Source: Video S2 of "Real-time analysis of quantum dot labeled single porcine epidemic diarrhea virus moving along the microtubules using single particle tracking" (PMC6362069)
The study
The authors label PEDV, an enveloped coronavirus of pigs, with quantum dots attached to its envelope by copper-free click chemistry, and follow single particles in live Vero cells to study how they behave in relation to microtubules.

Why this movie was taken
It is an enlarged view of one single virus, cropped from a wider movie (Video S1) of a live Vero cell. The cell was transiently transfected with an EGFP-microtubule plasmid (green, microtubules). The virus carries quantum dots (red); yellow or orange is where red and green overlap. The virus was attached to the cells at 4 °C for 30 min, then imaged by fluorescence microscopy at 37 °C. Single panel, 9 frames, 4 s apart; the printed clock runs from 0 s to 32 s and counts from the start of the clip, not from infection. The white circle is drawn on, presumably to mark the virus being followed. No scale bar is visible in the frames seen.

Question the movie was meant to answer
Does a single labelled virus change position over about half a minute, and if so how, relative to the microtubules?

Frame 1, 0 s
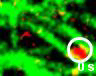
A single PEDV particle sits among the microtubules of a living Vero cell, and the experiment asks whether it travels along them. The wider movie of this cell places it over a microtubule-poor oval, presumably the nucleus, with microtubules converging beside that oval on a focus that is probably the organising centre. In many cells, dynein hauls cargo toward microtubule minus ends, usually at such a centre, while most kinesins pull the other way. An enveloped virus normally cannot grip these motors from outside the cell. PEDV enters Vero cells by endocytosis and passes through endosomes (PMC7011528), so a moving particle would probably be riding inside one. The quantum dots are attached to the envelope, so they report where the envelope is, not whether it has fused or released its genome.

At 0 s the circled virus lies over one EGFP-labelled microtubule bundle, close to a second, roughly parallel one; the first bundle runs into its spot and, in the wider view, passes on beneath it. Quantum-dot and EGFP signals overlap along the virus's edges. It is therefore close enough to engage a track, but blur makes both signals wider than the real structures, so overlap cannot prove binding, nor show whether the virus is still on the surface or already internalised. Weaker quantum-dot specks nearby could be other particles, free dots or background. Directed transport should carry the virus along a bundle; a tethered particle should only jitter, and free diffusion should wander without following the tracks.

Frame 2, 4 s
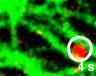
The virus is held almost in place over these 4 s, next to the same two microtubule bundles. The circled quantum-dot signal shifts by much less than its own width and looks slightly more compact, a change too small to separate from jitter or noise. Motors in other cells typically carry endosomes at about a micrometre per second during a run, which would probably displace this particle by several spot widths, so a sustained run is unlikely here. A pause between runs, a tether to a receptor or the cell cortex, or confinement in a stationary endosome would all fit, and a brief out-and-back movement could be missed between frames.

The fainter specks behave differently. One on the bundle that runs beneath the virus, farther along it, stays put, whereas those in the microtubule-free gap do not reappear in the same places. The latter could be loose dots, particles passing through focus or noise; at this interval they cannot be linked into tracks.

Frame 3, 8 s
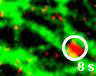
The virus shifts by roughly a third of its own spot width, approximately parallel to the adjacent bundle and toward the dense microtubule region. This is the first hint of movement along a track, but one step cannot establish transport. The spot is two to three times as wide as the thinnest microtubules; if blur makes those about 0.3 µm wide, the net rate is roughly 0.06 µm per second, far below typical motor speed. A brief run within a pause, slow drag or confined jitter could all produce it.

The microtubules also move, but less: the adjacent bundle shifts sideways by well under half as much, and a thin, separate one shifts a little the opposite way to the virus. Stage drift therefore does not explain the step, and sideways bending could supply only a small part of it; lengthwise sliding or cytoplasmic flow could still carry the virus without a motor stepping. The quantum-dot signal still overlaps EGFP at its edges, consistent with continued proximity. The bundle-associated speck noted earlier as staying put is now gone, so it was not a lasting attachment there, or its dot blinked off.

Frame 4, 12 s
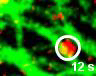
The virus makes a second displacement, slightly under half its own spot width, in the same general sense as the last: toward the dense microtubule region. Two steps with a shared component make pure jitter less likely, but two are too few to establish directed transport. The net rate still falls well below a typical uninterrupted motor run, so short steps broken by pauses, drag from a tether, or confined drift all remain possible.

The path is oblique to the bundles, partly along them and partly across the gap. The virus may therefore be changing its contact rather than following one track. Its EGFP overlap is now broader on the leading side, consistent with closer contact there, though a filament shifting beneath it would look the same.

Whole-field drift cannot explain the step: a thin microtubule shifts the opposite way, while a pair of quantum-dot specks between the bundles stays almost in place. Local microtubule bending or cytoplasmic flow could still have carried the virus.

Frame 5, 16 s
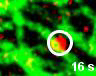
The virus advances again toward the dense microtubule region, and this time it moves along the adjacent bundle. Its displacement is a little over half its own spot width, the largest so far, and the third running in the same general direction. Persistence plus alignment with a track now favours guided transport over free diffusion or tethered jitter.

The bundle ahead and the thin microtubule joining it farther on stay nearly in place, so drift or sideways bending explains this step poorly, though lengthwise sliding remains possible. An EGFP strand now shows behind the virus, roughly in line with the bundle, as expected if the virus is moving over a continuous track.

On the same rough scale, net speed is about 0.1 µm per second, suggesting short motor runs with pauses, or opposing motors or drag, hidden between frames. Dynein is a candidate, because the wider movie shows the virus drawing nearer the focus where the microtubules converge, probably their minus ends; polarity itself is not labelled. The speck pair between the bundles has mostly faded, so it no longer serves as a fixed reference.

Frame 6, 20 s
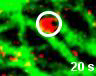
The virus makes its longest move yet, about 1.4 of its own spot widths in 4 s, and the persistent, accelerating path makes confined jitter or a short tether unlikely. Scaled roughly by the thinnest microtubules, the net rate is about 0.3 µm per second, still slower than a typical uninterrupted run, so a motor-driven burst with pauses would fit.

The virus has uncovered an EGFP bundle where it sat, confirming that the track continues beneath it. It still heads toward the dense microtubule region, but more steeply than the bundle runs, and now lies along its flank, facing the neighbouring bundle. EGFP overlap has shrunk to a thin rim, so the closer contact suggested at 12 s did not last. The virus may be loosely held or switching tracks.

The bundles and their junction ahead show no matching shift, so drift or bulk microtubule movement cannot explain the step; local flow remains possible.

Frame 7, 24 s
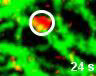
The virus slows sharply but keeps heading toward the dense microtubule region, advancing about a third of its own spot width, so the acceleration I noted at 20 s was a brief burst rather than a trend. A fast step followed by a slow one would fit stop-and-go transport, with motors detaching, stalling or working against drag, though frames 4 s apart hide the individual runs.

Its path also bends, now aiming more at the microtubule junction ahead. EGFP overlap has broadened from a thin rim into a patch on the side facing the original bundle, consistent with the virus settling back toward that track rather than switching to the neighbour.

The microtubules move too: the thin one descending from the junction shifts the same way by perhaps half as much, and the gap between the two bundles behind the virus narrows. Some of this small step may therefore be carriage by the network, making it weaker evidence for motor stepping than the 20 s move.

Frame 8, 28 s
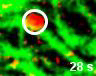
The virus makes another modest advance, a little over a third of its own spot width, and reaches the edge of the microtubule junction where the dense region begins. Two similar slow steps after the 20 s burst suggest it has settled back into slow, persistent progress. Short motor runs broken by pauses would fit, as would drag on an endosome entering a crowded crossing, though neither is resolved here.

This step is harder to attribute to the moving network. The thin microtubule descending from the junction now shifts slightly toward the virus, opposite to its travel, and the gap between the two bundles reopens. The narrowing at 24 s was therefore a reversible fluctuation, while the virus kept its heading.

More of the original bundle is exposed behind the virus, and EGFP overlap persists on the sides facing that bundle and the junction. This supports continued proximity to the track, but not which filament, if any, it is engaging.

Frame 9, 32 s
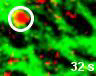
The virus speeds up again, moving nearly one of its own spot widths past the junction and into the dense microtubule region. This second-largest step corrects my 28 s suggestion that it had settled into slow progress: fast moves at 20 and 32 s, separated by slower ones, fit stop-and-go transport better. EGFP overlap now borders its leading side and flanks, but with so many filaments here, chance overlap is likely and the engaged track remains unclear.

The bundle it left dims and looks patchy just behind the virus while its farther part stays bright, and the thin microtubule below the junction is no longer distinct. These filaments may have bent, depolymerised or left focus. The large gap beyond the neighbouring bundle barely shifts, arguing against whole-field drift, though local network movement could contribute.

Over 32 s the virus does change position, persistently and at uneven speed, through microtubule-rich cytoplasm. In the wider movie, this path cuts its distance to the microtubule focus by about a third, as dynein-driven transport within an endosome would. Dynein and microtubule inhibition impair PEDV transport and perinuclear accumulation in Vero cells (PMC7872075), but only such disruption here would test this particle.

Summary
A PEDV particle moves persistently through the microtubule network of a Vero cell. Its quantum dots mark the envelope, and EGFP marks possible tracks. The wider movie shows it crossing a microtubule-poor oval, presumably the nucleus, toward a focus of converging microtubules, probably the organising centre. PEDV enters by endocytosis (PMC7011528), so it probably rides inside an endosome pulled by motors, but neither is labelled here.

From 0 to 4 s the virus barely moves beside a microtubule bundle. Small steps toward the dense microtubule region follow at 8 and 12 s, and a larger one along the bundle at 16 s. The longest step, about 1.4 of its own spot widths, comes at 20 s and runs more steeply than the bundle. Progress slows at 24 and 28 s as the virus nears a junction, then quickens at 32 s to nearly one spot width as it enters the dense region. The bundle shifts slightly, and its stretch just behind the virus dims by the end, so the network was not a fixed scaffold. Short motor-driven runs separated by pauses probably explain this best.

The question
Yes, the virus changes position, and this part is answered clearly. It travels about four and a half spot widths along a nearly straight path, in unequal steps and without a visible reversal. The whole field barely drifts, and in the wider movie a neighbouring particle over the same oval wanders within about a third of a spot width or so. Compare 0, 8, 16, 24 and 32 s; the 20 s frame shows the fastest step.

How it moves relative to microtubules is answered only partly. Its route broadly parallels a bundle and passes that bundle's junction, most convincingly at 16 s, but it departs obliquely at 12 and 20 s. Its distance to the focus falls by about a third, which favours minus-end-directed transport. EGFP overlap shows proximity, not attachment. One particle, 4 s sampling and no scale bar, depth information or microtubule disruption leave the motor and internalisation unresolved. Scaled by the thinnest microtubules, its net speed is only roughly 0.1 µm per second.

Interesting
1. The virus alternates slow and fast steps without visibly reversing. This could reflect one dominant motor direction with pauses or drag. Other PEDV particles in Vero cells move one way, both ways or not at all, and dynein or kinesin-1 loss slows them (PMC7872075). The uneven speed is fairly certain, the mechanism is not. Faster imaging with a polarity marker such as EB3, then dynein inhibition or nocodazole, would test it.

2. At 20 s the virus leaves the bundle's line, then approaches the junction at 24 to 28 s. It may have switched to a dim filament, swung on a loose tether or been carried by flow. The oblique path is moderately certain, track switching is a guess. Super-resolution or three-dimensional tracking with all microtubules labelled would help.

3. The virus keeps one compact quantum-dot signal in every frame, while fainter specks come and go. The envelope label probably stayed together on one carrier, without dispersing into a large membrane, though small-endosome fusion could look the same. The spot is two to three times as wide as the thinnest microtubules and nearly saturated, so several dots or clustered virions could contribute and its brightness cannot be followed. Confidence is moderate; labelling Rab5 or Rab7 with a dequenching fusion dye, and correlative electron microscopy, would test it.

